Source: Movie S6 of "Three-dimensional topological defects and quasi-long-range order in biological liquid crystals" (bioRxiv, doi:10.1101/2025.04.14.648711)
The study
The authors examine how cells are spatially organised in brain tumours (gliomas), using sectioned and optically cleared mouse and human tumours, and mouse glioma cells grown as flat cultures and filmed live.

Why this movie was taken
It is one of the time-lapse recordings of the flat culture system. The cells are adherent NPA mouse glioma cells, derived from genetically engineered tumours (p53 knockdown, NRAS-G12V, Atrx knockdown). They were seeded on a surface coated with poly-D-lysine and laminin and left about 24 h to attach. Green is GFP, which fills the cytosol and shows cell bodies; there is no nuclear or cell-death marker in this movie. Single panel, confocal microscope, 20x objective, 37°C and 5% CO2. The movie covers about 25 h; the exact frame interval is not given for this file (10 to 46 min across the study). No clock or scale bar is visible in the first and last frames. No drug or other treatment is described.

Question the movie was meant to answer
How are the cells arranged across the culture, and does their arrangement change over time?

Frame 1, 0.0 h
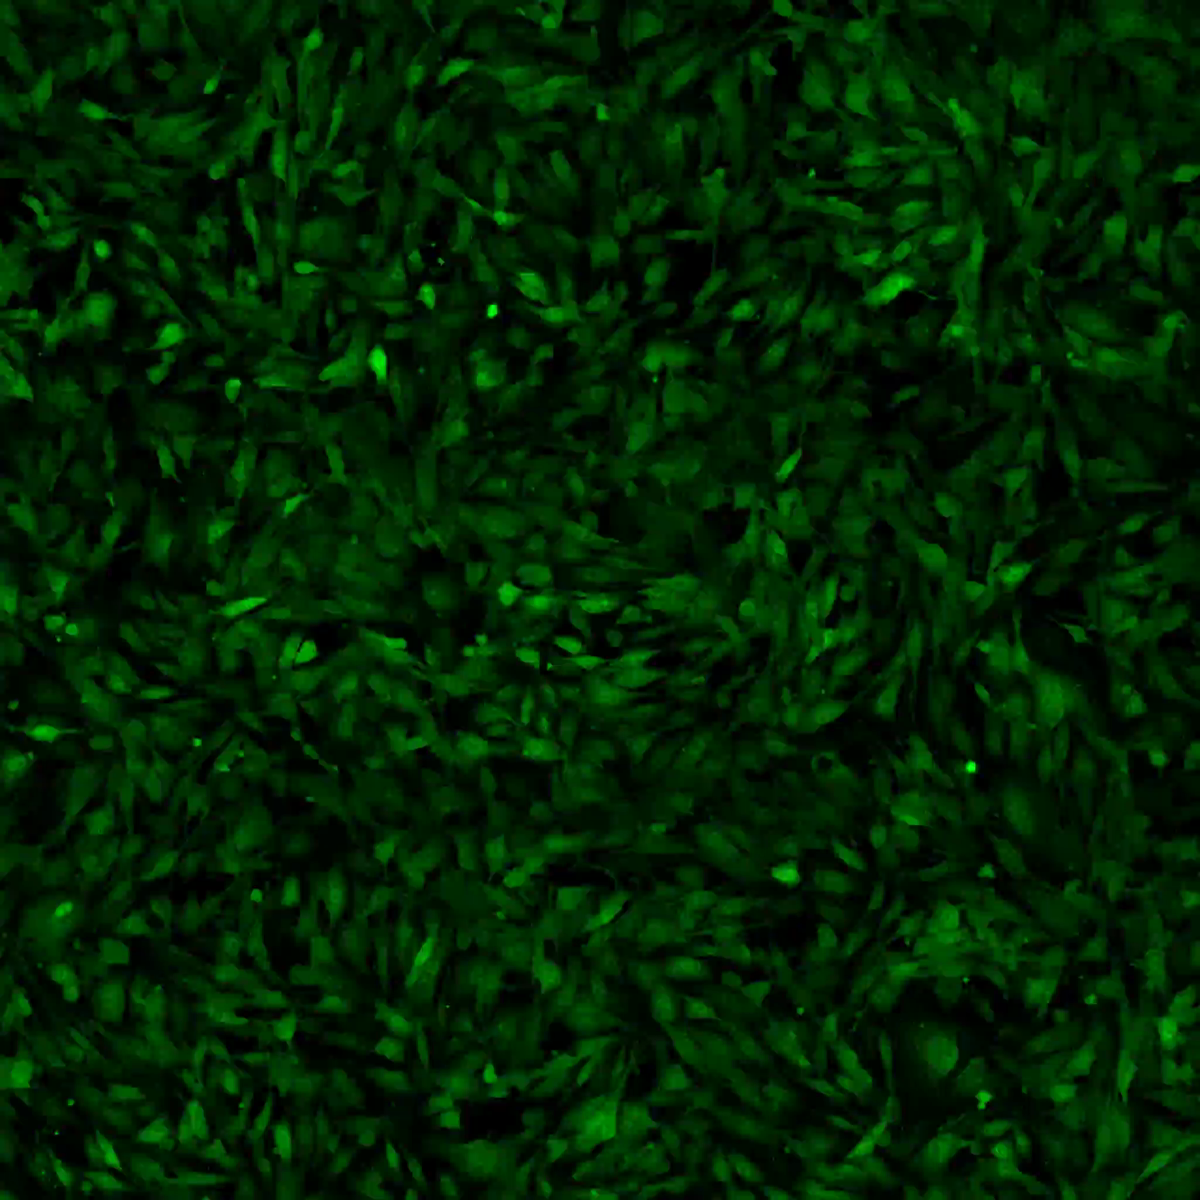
The system is a sheet of NPA mouse glioma cells gripping a poly-D-lysine and laminin surface, on which laminin probably engages integrins and lets the cells spread, pull and crawl. NRAS-G12V supplies constant growth signalling and p53 knockdown weakens cell-cycle arrest, so crowding is expected to rise. In other cultures of elongated, motile cells, neighbours that collide and slide past one another tend to line up, and patches of shared direction grow until they meet at disordered boundaries. The movie asks whether untreated glioma cells organise this way, and whether the pattern holds or shifts over a day.

At the start the culture is already almost confluent, with cytosolic GFP filling most of the area and only small cell-free gaps between bodies. Many cells are spindle-shaped, and alignment is local: small groups lie parallel, and in the close-up a band of side-by-side cells gives way to neighbours turned at a steep angle, while other patches mix polygonal and spindle cells with no common axis. A few compact, bright rounded cells could be dividing, dying or loosely attached; GFP alone cannot say. Brightness differences probably reflect expression level and cell thickness. Whether aligned cells also move together cannot be judged from one frame.

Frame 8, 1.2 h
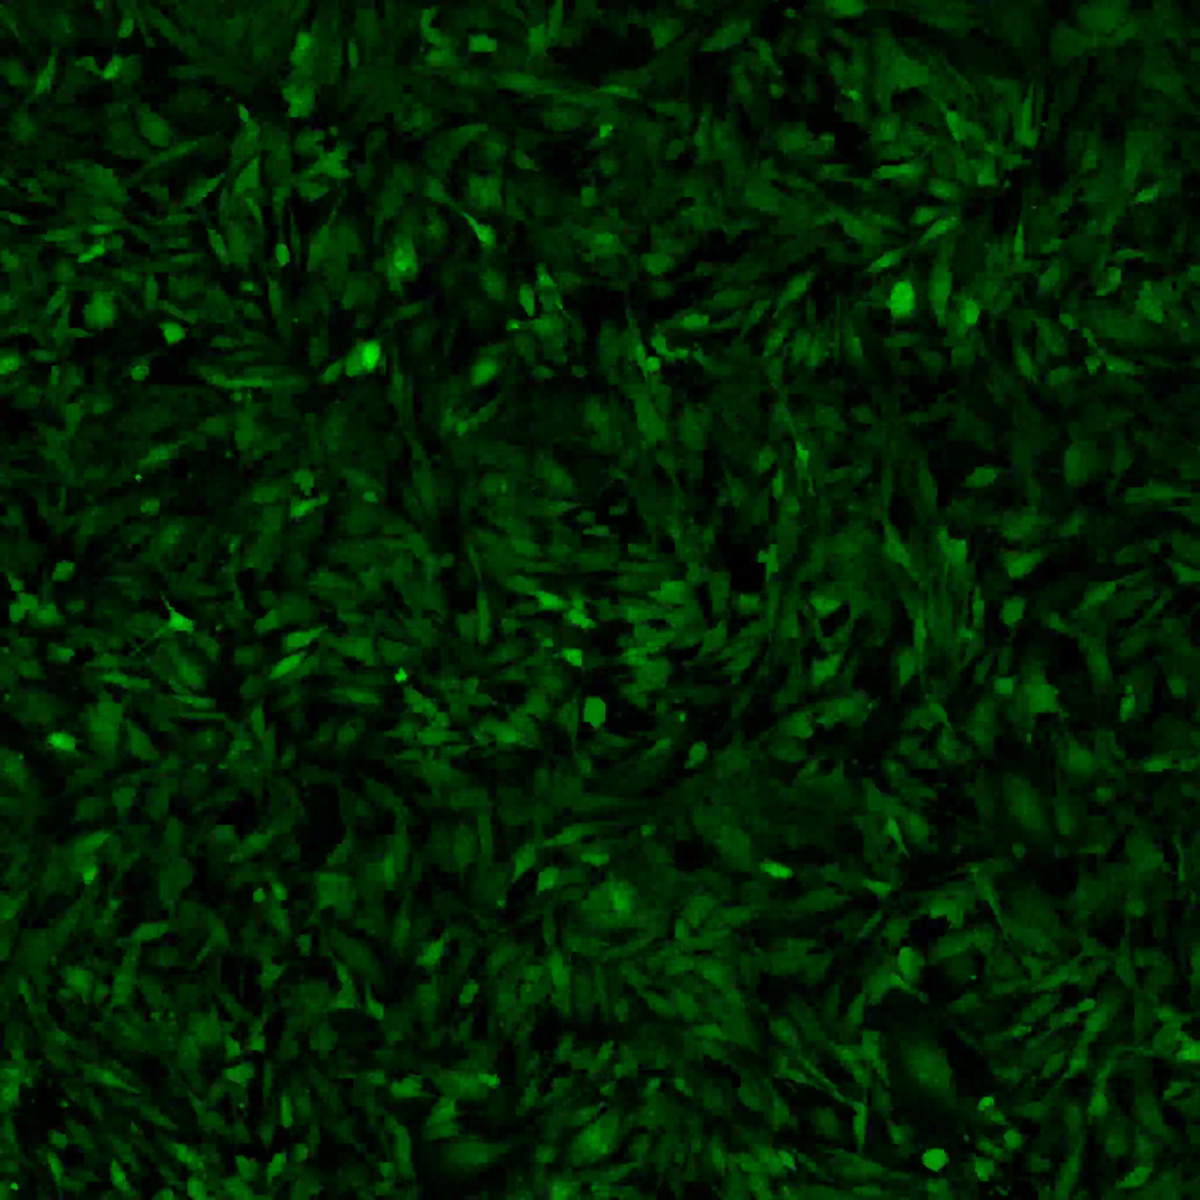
The glioma cells are crawling and reshaping individually while the sheet keeps its local order. Spindle cells shift and change outline, so many cannot be followed with confidence, yet the central band of roughly parallel cells persists, still bordered by neighbours turned at a steep angle. A pattern that outlasts small displacements suggests that contact with aligned neighbours guides each cell, though slow movement alone could also preserve it. Gaps open and close without net clearing.

One bright cell, probably the spindle seen earlier in the same area, shifts by about a body length, then stays nearly in place and extends thin, branched processes, probably by actin- and microtubule-driven protrusion. In the upper part of the culture, another bright elongated cell gradually becomes compact and rounded. Mitotic entry fits, but so does detachment or early death; no daughters appear yet. Coordinated flow is not evident: neighbours do not shift visibly as a block.

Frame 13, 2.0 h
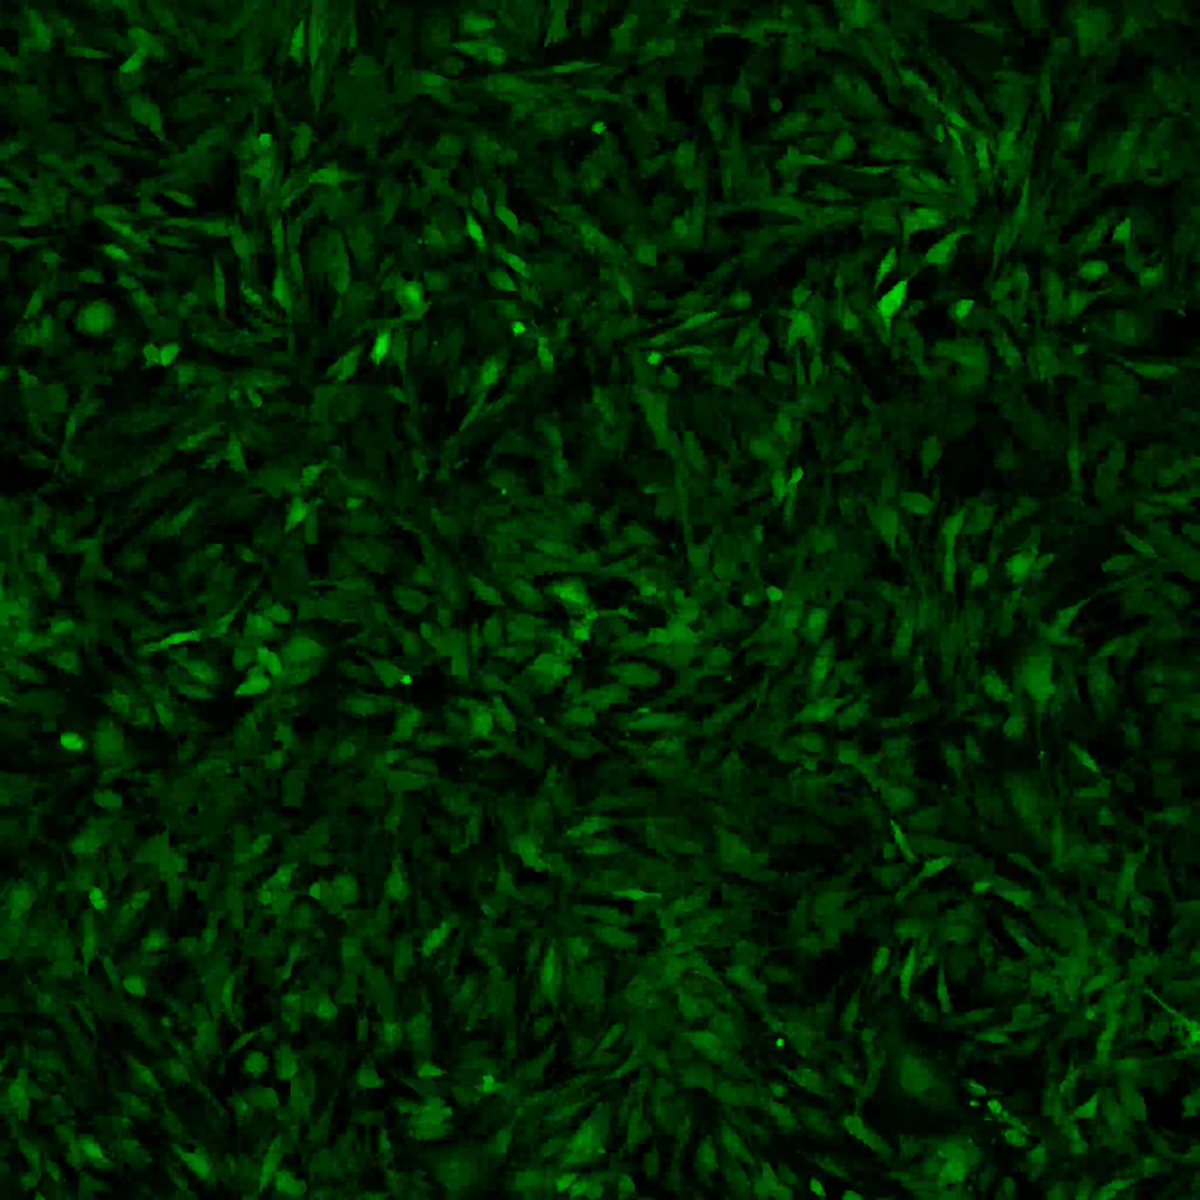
Individual glioma cells keep switching between compact, branched and spindle shapes while the sheet's local order holds. In the upper culture, two bright compact cells spread again over about half an hour and end as tapered spindles. This argues against death for both and fits reversible loosening and re-gripping of the laminin surface, or exit from mitosis. A small round cell appears beside one of them at 1.3 h, but I cannot confirm it as a daughter. The branched bright cell from the last note draws in its side processes and becomes a narrow spindle, probably by polarising its actin and microtubules along one axis.

At the edge of a gap low in the culture, compact bodies give way to a cluster of small bright fragments, consistent with apoptotic breakup, though GFP alone cannot prove it.

The central band of parallel cells persists, and slender cells above it lie side by side from about 1.6 h, so alignment may be forming locally. The cells still show no clear collective flow.

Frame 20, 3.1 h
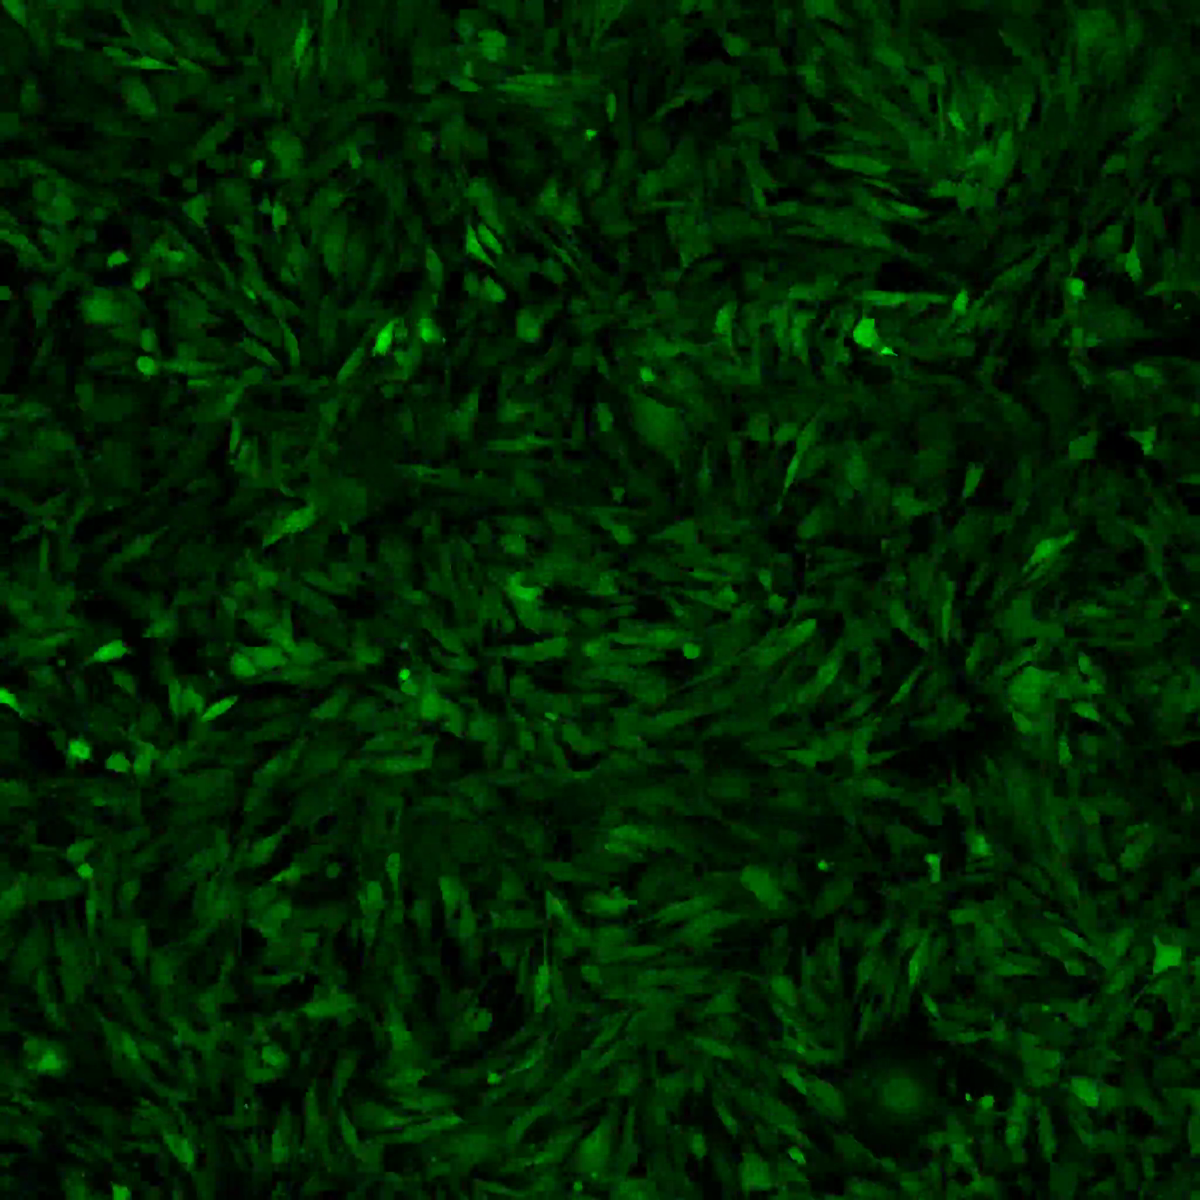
The glioma cells are refining their local alignment while individual cells keep remodelling. In the central band, many blunt, polygonal bodies give way to slimmer cells lying side by side, and by 3.1 h their long axes trace shallow arcs. Below it, cells fan into similarly curved groups. This gradual sharpening favours active alignment over mere persistence, probably because crowded spindles steer along one another's sides, although collective flow still is not evident.

A small gap in the band closes by about 2.6 h as neighbours stretch along its edge. Just above the band, one cell lengthens into a thin strand, then shortens into a spindle near the same place, consistent with protrusion followed by rear retraction.

The brightest spindle in the upper culture compacts again from 2.6 h, leaving a small process or fragment beside it. Its repeated rounding weakens the earlier mitotic-exit reading and fits cycles of adhesion better, though early death remains possible. Fewer fragments remain at the lower gap, perhaps through dispersal or engulfment.

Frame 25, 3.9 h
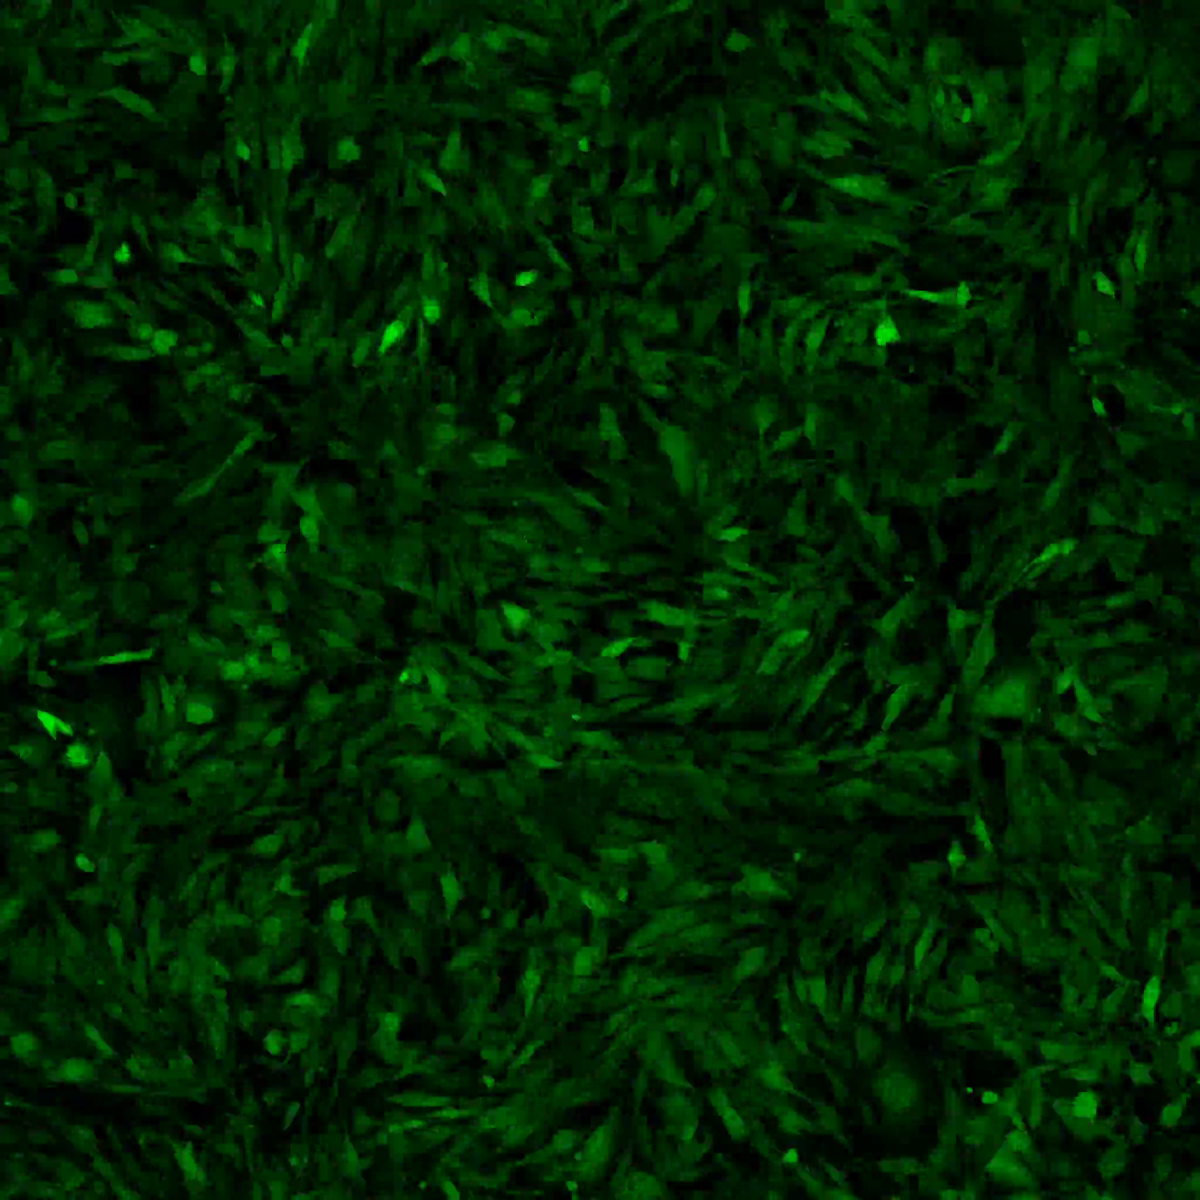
The glioma cells keep elongating and crawling one by one, while the sheet's patchwork of local orientations largely holds. In the left-hand culture, the brightest spindle enters from the edge and creeps steadily about a body length along its own axis, then looks forked by 3.9 h. Forking suggests competing protrusions, though overlapping cells are possible. Because this cell moves the way it points, orientation could guide migration, but one track cannot show that its neighbours move together.

Nearby, one spindle slims into a thin rod while another shortens and rounds. Farther up, a blunt cell draws out into a long, straight strand, and beside it a branched form seen around 3.3–3.5 h resolves into compact bodies; retraction or separation of overlapping cells fits as well as division.

The central band remains aligned, but a small oval gap opens within it and other gaps widen at its right-hand border, perhaps where cells pull apart along different axes. The bright cell that repeatedly rounded in the upper culture spreads and compacts again, which makes early death less likely.

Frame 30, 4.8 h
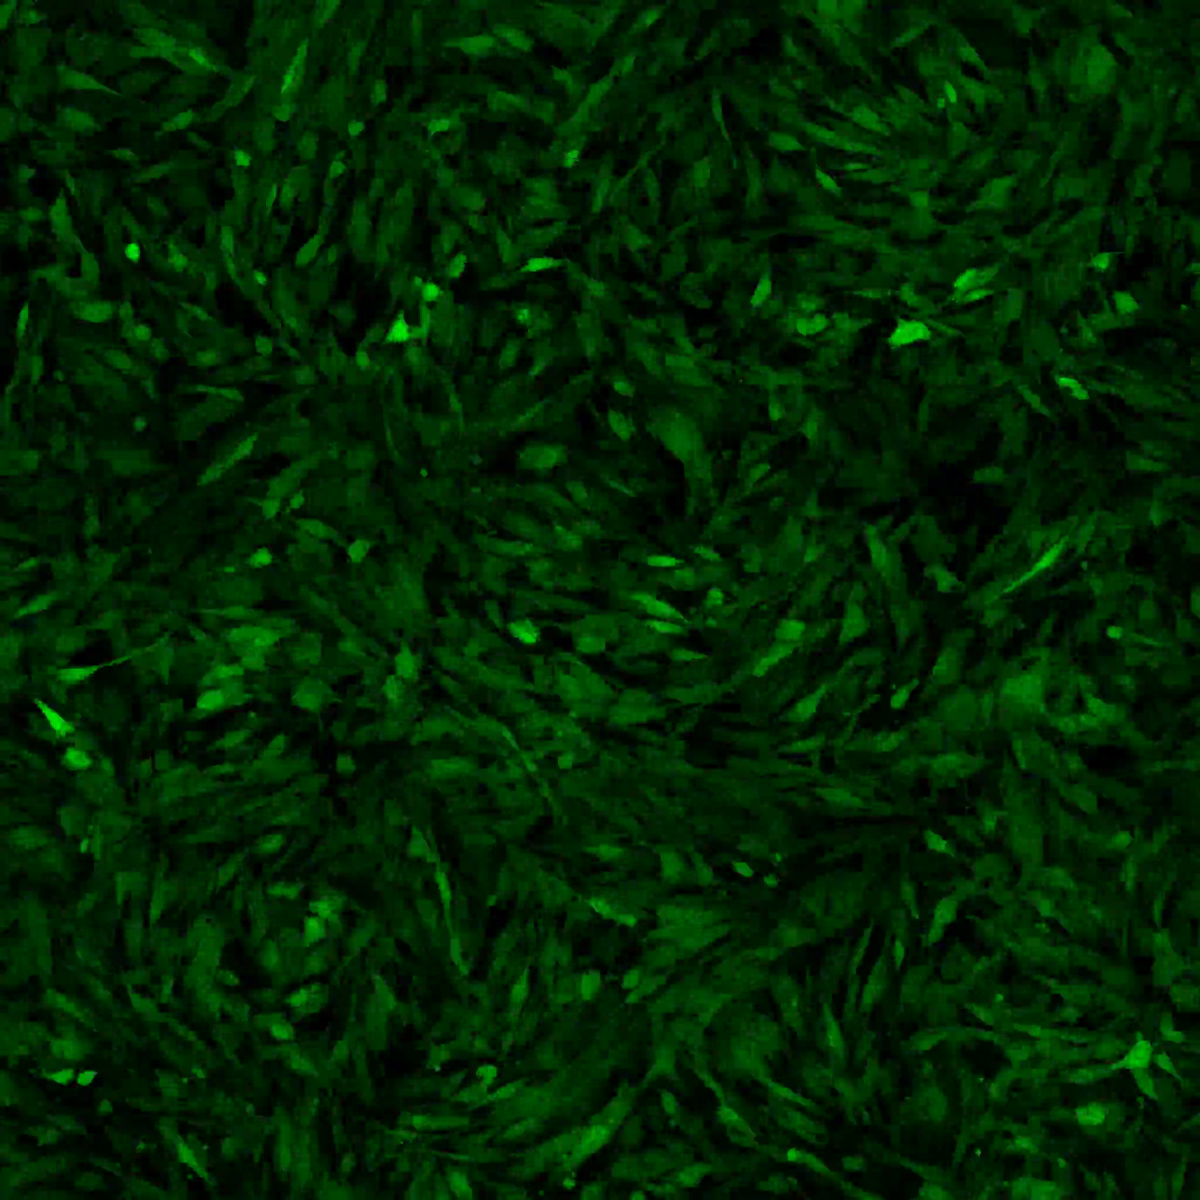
The glioma cells are arranging into curved groups as well as straight parallel ones, and they still remodel individually. Around a broad, nearly stationary cell above the central band, slim neighbours now trace a bowl-shaped arc, and low in the left-hand culture curved spindles surround compact bodies from about 4.3 h. Such whorls could form where differently aligned patches must bend to meet. They need not mean rotation: recognisable cells in the band barely travel, so coordinated flow remains unproven.

The band's oval gap closes, and spaces along its right-hand border largely fill while another opens just above, so cell-free space is redistributed as cells spread and retract. Low on the right, a bright spindle creeps about a body length, then becomes star-shaped from 4.4 h, probably losing its single polarity axis as several protrusions compete. The forked cell on the left instead resolves into one tapered body, suggesting its fork was transient. The repeatedly rounding cell in the upper culture stays broad and attached.

